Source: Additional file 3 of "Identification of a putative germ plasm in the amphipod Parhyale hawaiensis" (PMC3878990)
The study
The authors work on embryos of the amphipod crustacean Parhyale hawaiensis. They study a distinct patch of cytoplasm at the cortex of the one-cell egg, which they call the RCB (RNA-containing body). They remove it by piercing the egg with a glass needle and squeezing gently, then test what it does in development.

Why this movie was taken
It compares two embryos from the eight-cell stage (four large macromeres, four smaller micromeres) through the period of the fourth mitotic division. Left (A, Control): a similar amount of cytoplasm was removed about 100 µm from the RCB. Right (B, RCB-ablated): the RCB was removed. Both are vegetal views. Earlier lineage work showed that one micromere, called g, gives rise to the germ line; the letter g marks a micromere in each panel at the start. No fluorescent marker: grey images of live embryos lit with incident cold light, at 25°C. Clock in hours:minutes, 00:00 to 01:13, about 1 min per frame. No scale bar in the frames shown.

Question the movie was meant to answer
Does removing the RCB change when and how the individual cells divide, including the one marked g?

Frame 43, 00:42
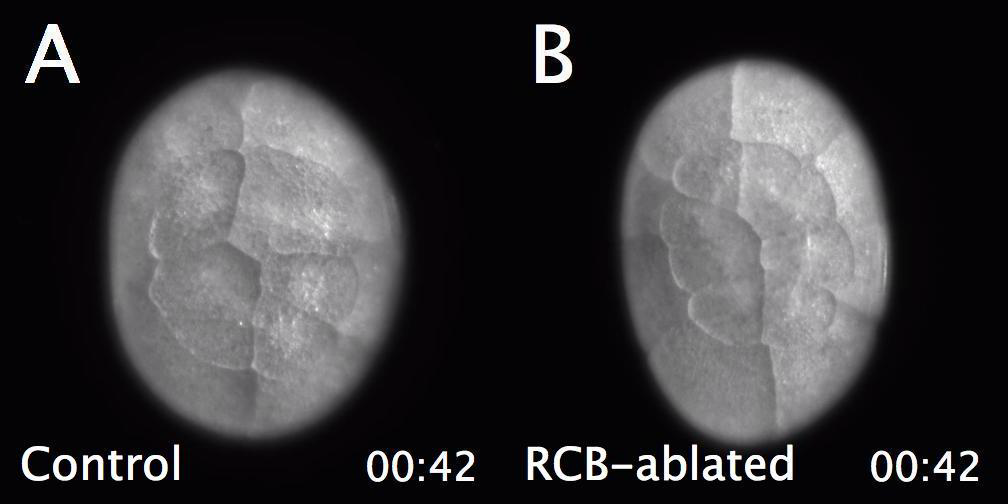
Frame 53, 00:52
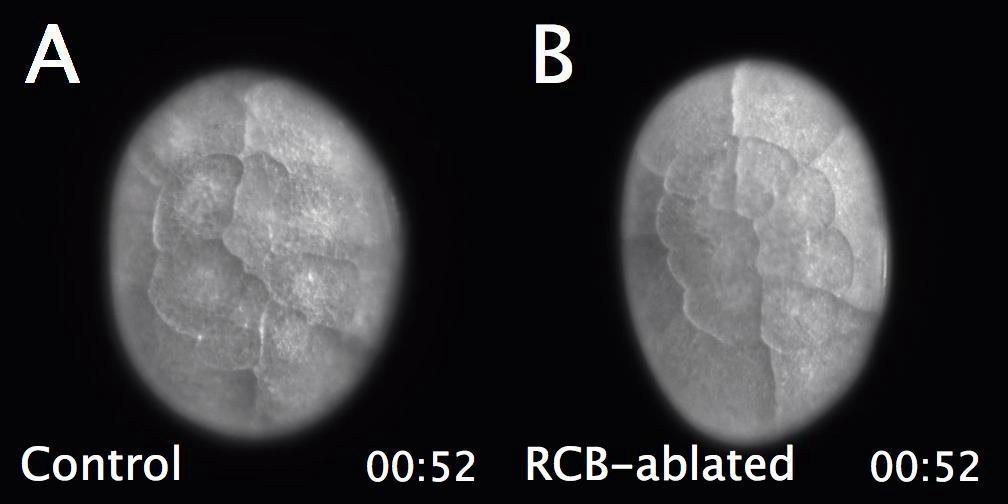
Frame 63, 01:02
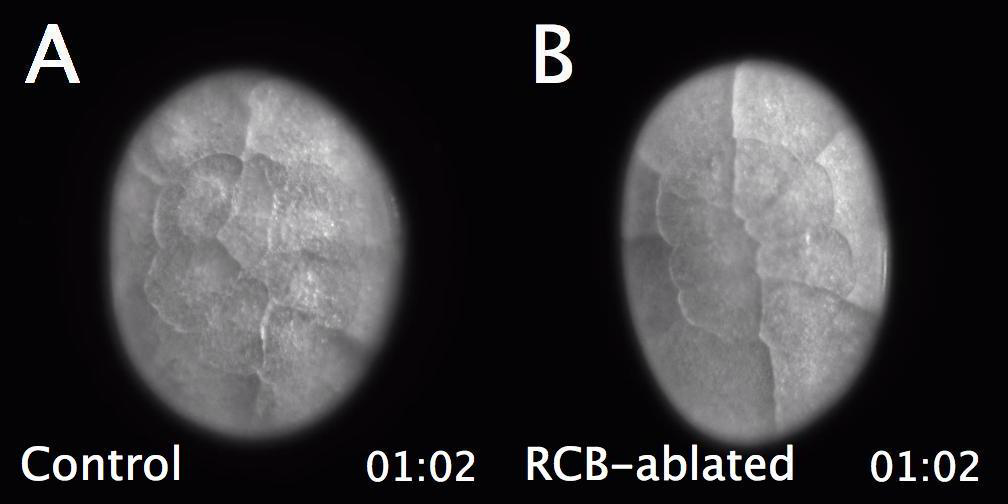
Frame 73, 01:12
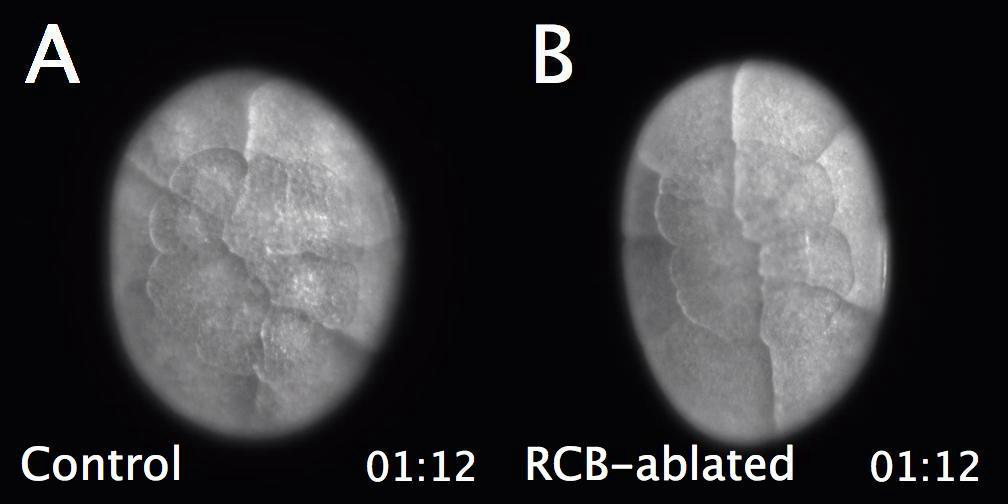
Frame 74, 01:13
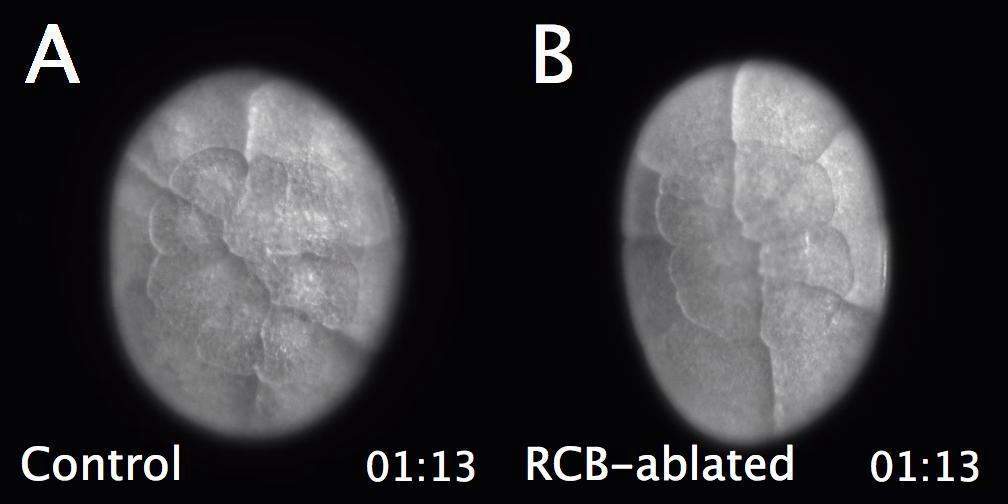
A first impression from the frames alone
Control delay looks graded across the micromeres: farthest from g first, its two neighbours next, g last. Seen: g's diagonal neighbour furrows at about 00:39. The two cells touching g follow, one showing a faint line at 00:42 and a deep notch by 00:49, the other an internal edge at 00:50 and a full boundary by about 01:00. g cleaves at 01:09-01:12. In the ablated embryo all four fall within about 5 min. Inference: the RCB may do more than switch one cell. Its material could be shared unevenly among early blastomeres, or g could slow cells it touches. The background asks only about individual cells and does not predict a gradient.

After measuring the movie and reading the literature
Staggered cleavage is real; its order isn't fixed
In this one control embryo the small cell opposite the germ-line cell divides first, the two between them about 5 to 13 minutes later and the germ-line cell about 30 minutes later, but the paper's own plot of eleven controls rules out that exact order in five of them.

The direct test, whether the cell opposite g divides first in many controls, cannot be run: the paper's plot pools the three somatic micromeres in one colour. No experiment here tests a cause.

What is seen is one control embryo. The diagonal cell, which does not touch g, furrows at about 0:38. The lower-left neighbour indents at 0:43-0:45 and is deeply notched by 0:51. The upper-right neighbour shows a line at about 0:49 and a clear boundary by 0:55. The germ-line founder g pinches from about 1:07 and is cut through by 1:12. Only the first furrow is backed by a clear kymograph; the neighbours' times shift by minutes with the criterion. In the one ablated embryo all four notch at 0:38-0:43. Brightness is stable, with no splice in this interval.

The other movies opened cannot be scored: one is lateral without a clock, one ends at eight cells. Figure 3C can partly stand in. Read by position, it gives 11 controls, each with one g marker, and 12 ablated embryos, reproducing the paper's 75% within 5 min. The first control reads 0, 11, 11 and g 29, probably this embryo. Three of 11 controls show one cell first, two together later and g last. Five of 11 exclude it, because at least two somatic cells tie for first and only one somatic cell lacks contact with g. Three are ambiguous. A looser rule, one somatic cell first and g strictly last, fits six of 11, with the first cell unnamed.

If g slowed its neighbours, their delays should rise together. The correlation is 0.57 (p=0.064), and p=0.10 once the shared zero is allowed for. One weak lead remains: somatic cells within 5 min in 3 of 11 controls against all four within 5 min in 9 of 12 ablated embryos (p=0.039). The rank test gives p=0.155, and the comparison was chosen after seeing the data. Germ-line RNAs are around all eight nuclei, without a visible gradient.

The paper reports g's delay and its loss, and plots the somatic stagger without discussing it. Slow germ-line cells are known in worms, and a maternal RNA knockdown can delay one Parhyale blastomere. Known g lateness plus variable somatic asynchrony is the likeliest reading, about 65%. Timing by quadrant, hinted at by one early macromere, is the main rival. Scoring the original recordings by named cell would settle it.

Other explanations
1. Timing inherited by quadrant from earlier divisions, or a wave across the egg (about 15%). FOR: in this one control the macromere beside the first micromere also cleaves early. AGAINST: the paper calls the first three divisions synchronous; the movie starts at eight cells, so untested here.

2. RCB material shared in graded amounts (about 8%). FOR: non-g spread in controls (11,15,5,11,7,2,8,0,14,12,6; median 8 min) against four-cell spread in ablated embryos (15,8,0,3,2,0,3,3,5,5,16,4; median 3.5); 3/11 against 9/12 within 5 min, Fisher p=0.039. AGAINST: rank test p=0.155, or 0.09 with a three-cell ablated spread; comparison chosen after seeing the data; 3 of 12 ablated embryos still spread 8-16 min; 5 of 11 controls break the order; vasa, gcl and orb RNA lies around nuclei in all eight cells with no graded domain visible. No test of RCB inheritance exists here.

3. g slows the cells it touches (about 5%). FOR: g delay and mean non-g delay correlate, rho 0.57, p=0.064. AGAINST: p=0.10 one-sided once the shared zero is allowed for; lead of g against non-g spread rho 0.32, p=0.33; 5 of 11 controls have an undelayed neighbour. Isolation of g or neighbours not done here.

4. Shading or viewing angle (about 3%). Furrows deepen steadily and brightness is stable; could shift the neighbours' times by minutes, not the first-to-last order.

About 4% is left for causes not listed.

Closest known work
PMC3878990 (opened; nearest): the same experiment; reports g's delay and its loss and plots the non-g stagger. What is left: the stagger is not ordered, compared between treatments or discussed. It cites its reference 36 for a 10-60 min g delay in 88% of wild-type embryos; I could not open that reference, and it may give the order of the others.
PMC3572164 (opened, passages): Parhyale; maternal RNAs differ among eight-cell blastomeres, and knockdown of one delays one four-cell blastomere by about 30 min. Same: maternal RNA affecting blastomere timing. Differs: earlier division, no order around g.
PMC7859328 (opened, passages): C. elegans germline cells divide more slowly than somatic sisters, P1 about 2 min after AB, through replication checkpoint and other cell-cycle regulators. Differs: sister asymmetry, not a gradient across neighbours.
PMC7255879 (opened): C. elegans cyclin CYB-3 is higher in somatic than germline sisters, lost in par-4. Differs likewise; it is a protein distribution, not timing.
Searches on amphipod cleavage, Parhyale gastrulation, germ plasm timing and penaeid mesendoderm showed no paper on ordered micromere timing in titles or openings; older non-open lineage papers were out of reach.

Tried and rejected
Kymographs across every furrow: usable only for the lower-right control furrow and the right-hand ablated furrows. S4 as a second control: micromeres could not be named and there is no clock. Dropping control 9, where g is not late, gives rho 0.81, p=0.004 and, for g's lead against non-g spread, rho 0.68, p=0.031; both rejected as post hoc. Raw correlation of delays rejected because all times share the earliest cell as zero (p=0.10 after correction). Rank tests on spread not significant (p=0.155 and 0.09).

